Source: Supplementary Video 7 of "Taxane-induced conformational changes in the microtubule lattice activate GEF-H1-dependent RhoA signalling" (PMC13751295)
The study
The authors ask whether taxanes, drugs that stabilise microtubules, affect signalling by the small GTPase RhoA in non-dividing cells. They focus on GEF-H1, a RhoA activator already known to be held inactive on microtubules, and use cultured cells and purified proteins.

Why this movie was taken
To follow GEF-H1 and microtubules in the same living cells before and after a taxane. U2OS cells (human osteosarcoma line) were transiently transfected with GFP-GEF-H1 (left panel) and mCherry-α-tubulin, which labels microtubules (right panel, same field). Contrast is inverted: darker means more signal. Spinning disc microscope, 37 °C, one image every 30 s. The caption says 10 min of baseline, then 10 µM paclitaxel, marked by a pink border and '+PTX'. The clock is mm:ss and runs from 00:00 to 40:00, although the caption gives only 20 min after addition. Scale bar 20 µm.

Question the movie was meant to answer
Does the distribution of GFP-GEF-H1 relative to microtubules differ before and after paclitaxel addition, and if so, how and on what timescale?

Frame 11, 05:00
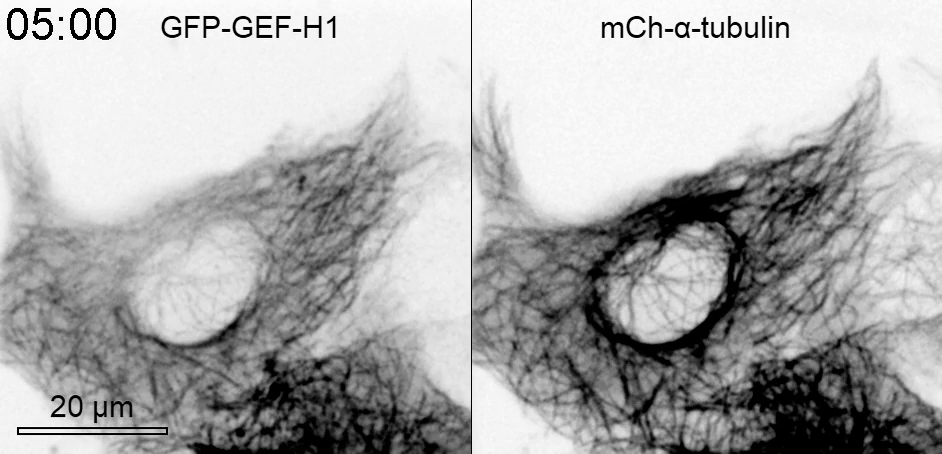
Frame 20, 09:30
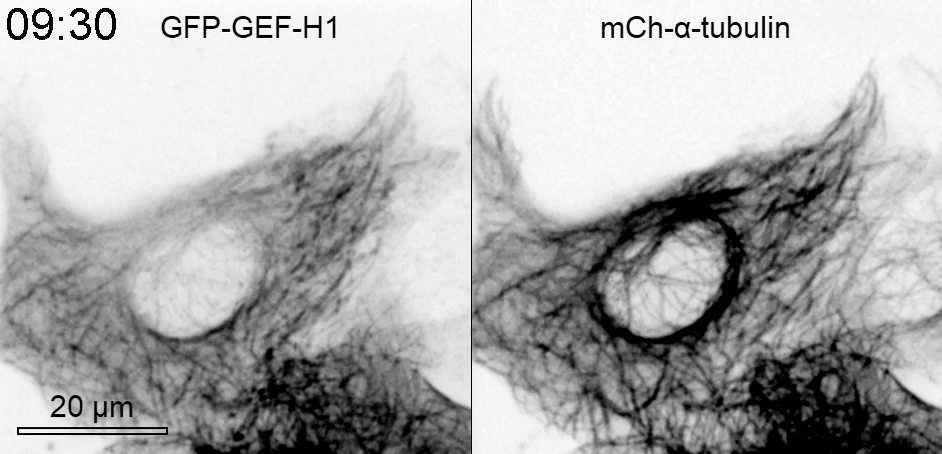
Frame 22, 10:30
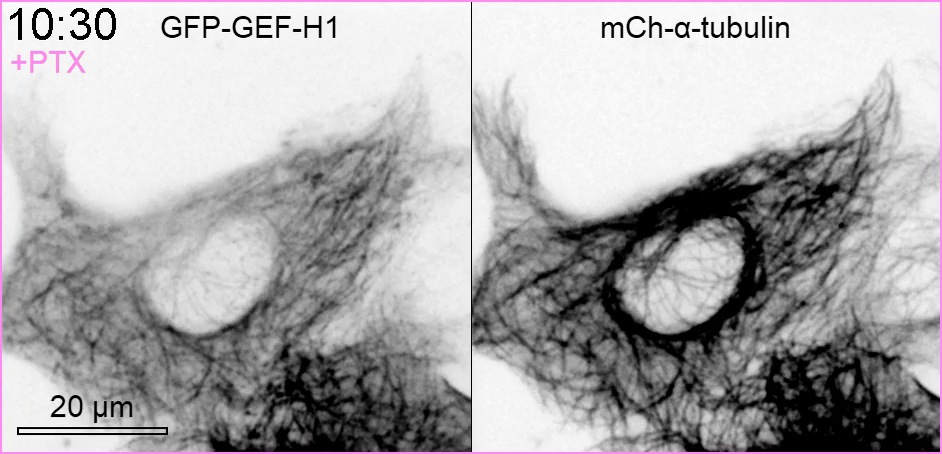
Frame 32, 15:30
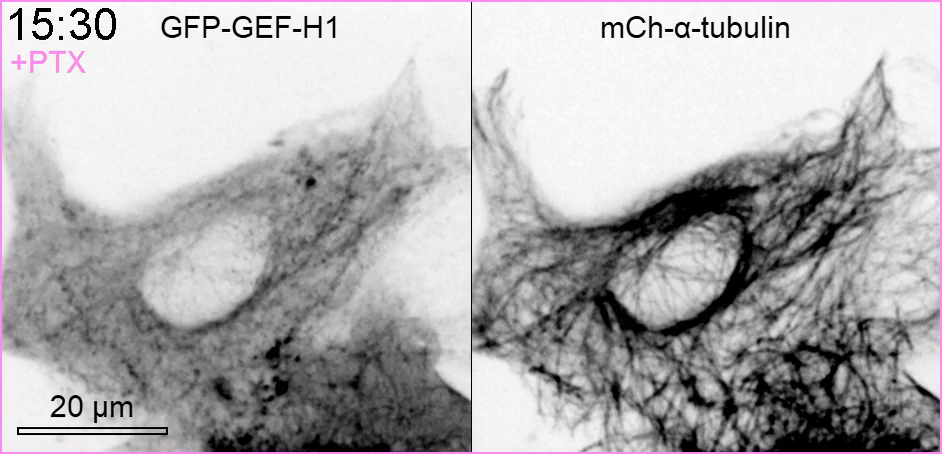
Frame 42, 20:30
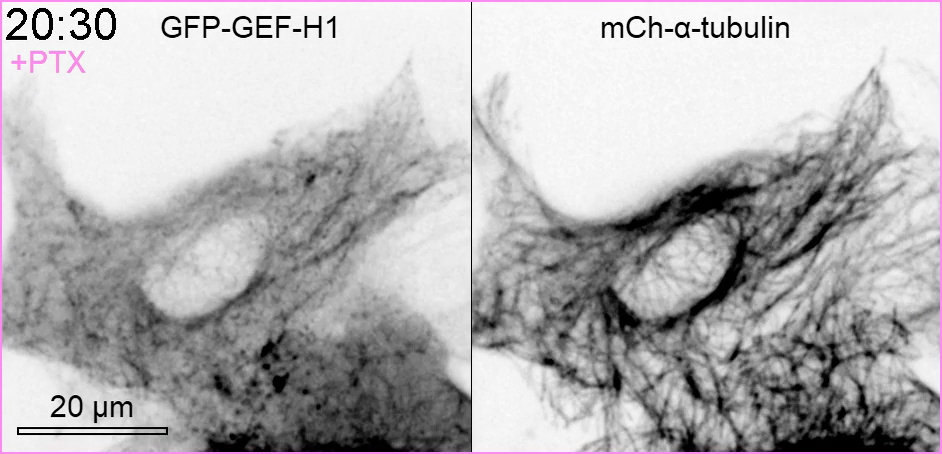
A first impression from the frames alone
GEF-H1 leaves intact microtubules almost everywhere at once, with no release front visible at this sampling. Seen: GFP-GEF-H1 marks filaments at 10:00 and 10:30. At 11:00 haze dominates in both cells, while tubulin filaments stay sharp and their layout is nearly unchanged. No sampled frame shows release spreading from filament ends, the cell edge or the thin regions. Established: paclitaxel binds inside the microtubule lumen, so it has to reach those sites through ends, defects or the wall. Inference: entry along the whole lattice, or a lattice change at low occupancy that spreads along each filament, would fit better than slow filling from the ends. Release also precedes visible bundling, which makes bundling an unlikely cause. A front lasting less than 30 s would be missed.

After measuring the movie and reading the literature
Taxol strips GEF-H1 off microtubules within 30 seconds
In three of three cells filmed, paclitaxel moved much of the signalling protein GEF-H1 off still-intact microtubules mostly within one 30-second step, but pictures this far apart cannot show how the drug got in or whether release ran along single filaments.

What the movie cannot test comes first. It has no drug signal, no measure of lattice spacing, one high dose, and frames 30 s apart in a network where filaments cannot be followed end to end. So how paclitaxel enters, and whether release runs along each filament, cannot be decided here.

The observation itself holds. GEF-H1 normally sits on microtubules, where it is inactive. Between 10:30 and 11:00 the degree to which GFP follows tubulin falls from 0.90 to 0.61 of baseline and stays low. Signal between filaments rises in both U2OS cells, as expected if protein moves into cytosol. The tubulin pattern changes only a little more than between baseline frames (0.73 against 0.79-0.82).

A slow front across the cell was not found: 18 of 19 patches were near their final state at 11:00, and synthetic fronts put into the same frames were recovered. Several results limit this. One patch lagged. Some loss was present by 10:30, with a slight edge-first order that largely predates it. In the single HT1080 cell, the deepest zone kept falling for one more frame. A short outer-first lag therefore remains possible. The field also moves at 10:00 and 10:30, so drug arrival is not timed. Release is partial, levelling near 0.55-0.6 of baseline.

Fast loss occurred in 3 of 3 paclitaxel cells, from 2 movies. Neither of 2 control movies lost GEF-H1 in a lasting step, though discodermolide fell slightly at addition and then drifted, and DMSO dipped for one frame to 0.75. Coarsening of microtubules mostly follows release in U2OS but coincides with it in HT1080, so bundling is disfavoured, not excluded.

The best explanation is the paper's own: paclitaxel quickly changes the lattice and GEF-H1 binds it poorly. The paper states release within 1 min, citing this movie, and describes rapid loss and expansion with purified proteins. An independent study opened here reports near-instantaneous loss in U2OS at 100 nM, and slower loss with K40R tubulin, in tension with the source paper on tubulin modification. Entry through wall nanopores is already described.

The core result is thus already in the source paper. What is left is a modest limit on cell-scale order in one U2OS field; the mechanistic extension is untested. No figure files were supplied, so Figs 3f and 4j-o were judged from legends and text alone.

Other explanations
1. Fast front along each filament from ends or defects, done in under 30 s: not excluded; the data cannot see it. About 15%.
2. Cell-scale outer-first order: a front lasting longer than one interval is not seen in U2OS (18 of 19 patches near plateau in one step; synthetic-front control works). A shorter outer-first lag is not excluded: U2OS bands at frame 22 are slightly graded and the HT1080 deepest band lags by a frame, although HT1080 patches show no clean order. About 15% for a short lag, under 5% for a slow front in U2OS.
3. Bundling causes release: disfavoured in the U2OS field, where coarsening mostly follows release. In the HT1080 cell coarse contrast rises with release (0.181, 0.197, 0.219 at frames 21-23), so order is unresolved in 1 of 2 movies. About 10%.
4. Focus or handling artefact: shifts occur at frames 20-22, and controls show small or one-frame changes (discodermolide 0.94, DMSO 0.75). But the U2OS step is at 22-23, tubulin contrast does not fall, and loss lasts to the end. About 5% as main cause.
5. Acetylation or residue K40: the source rejects tubulin modification; PMC13559774 reports slower, less complete release with K40R tubulin. Disputed; the movie cannot decide.
6. Released haze lowers normalised contrast and so overstates loss: partly true. Over the nucleus the absolute slope fell only 0.255 to 0.192, then rose to 0.27, so some filaments keep or regain signal there.

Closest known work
PMC13751295 (source, opened in large part): same movie; states release within 1 min and proposes lattice expansion. Does not, in text read, map spatial order.
PMC13559774 (opened in part; nearest independent paper): same proteins in U2OS by TIRF, 30 s frames, 100 nM paclitaxel, 12 movies per condition, 'near-instantaneous' GEF-H1 loss from microtubules that condense; slower with K40R tubulin. No front analysis in passages read.
PMC12885479 (opened in part): Taxol changes lattice binding of other probes in cells within minutes and evicts EB3.
PMC4460180 (opened in part): taxanes reach the lumen through wall nanopores, citing earlier work.
PMC11471893 and PMC10505170 (abstracts only): Taxol expands lattices in cells; isotype-dependent in vitro.
Left as new: only a limit on cell-scale spatial order at 30 s sampling in one U2OS field.

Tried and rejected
Edge-distance bands, nucleus-distance bands and patch maps for a front: no slow front in U2OS; synthetic fronts detectable.
By eye HT1080 tips seemed to clear before the perinuclear area at frame 22; bands show only a deepest-band lag and patches are too noisy to order.
Over-nucleus retention as a separate finding: thin cytosol and a shrinking mask make it weak.
Unregistered band correlations kept only as a cross-check because DMSO values fluctuate.
Searches for taxoid binding kinetics returned no kinetic paper.

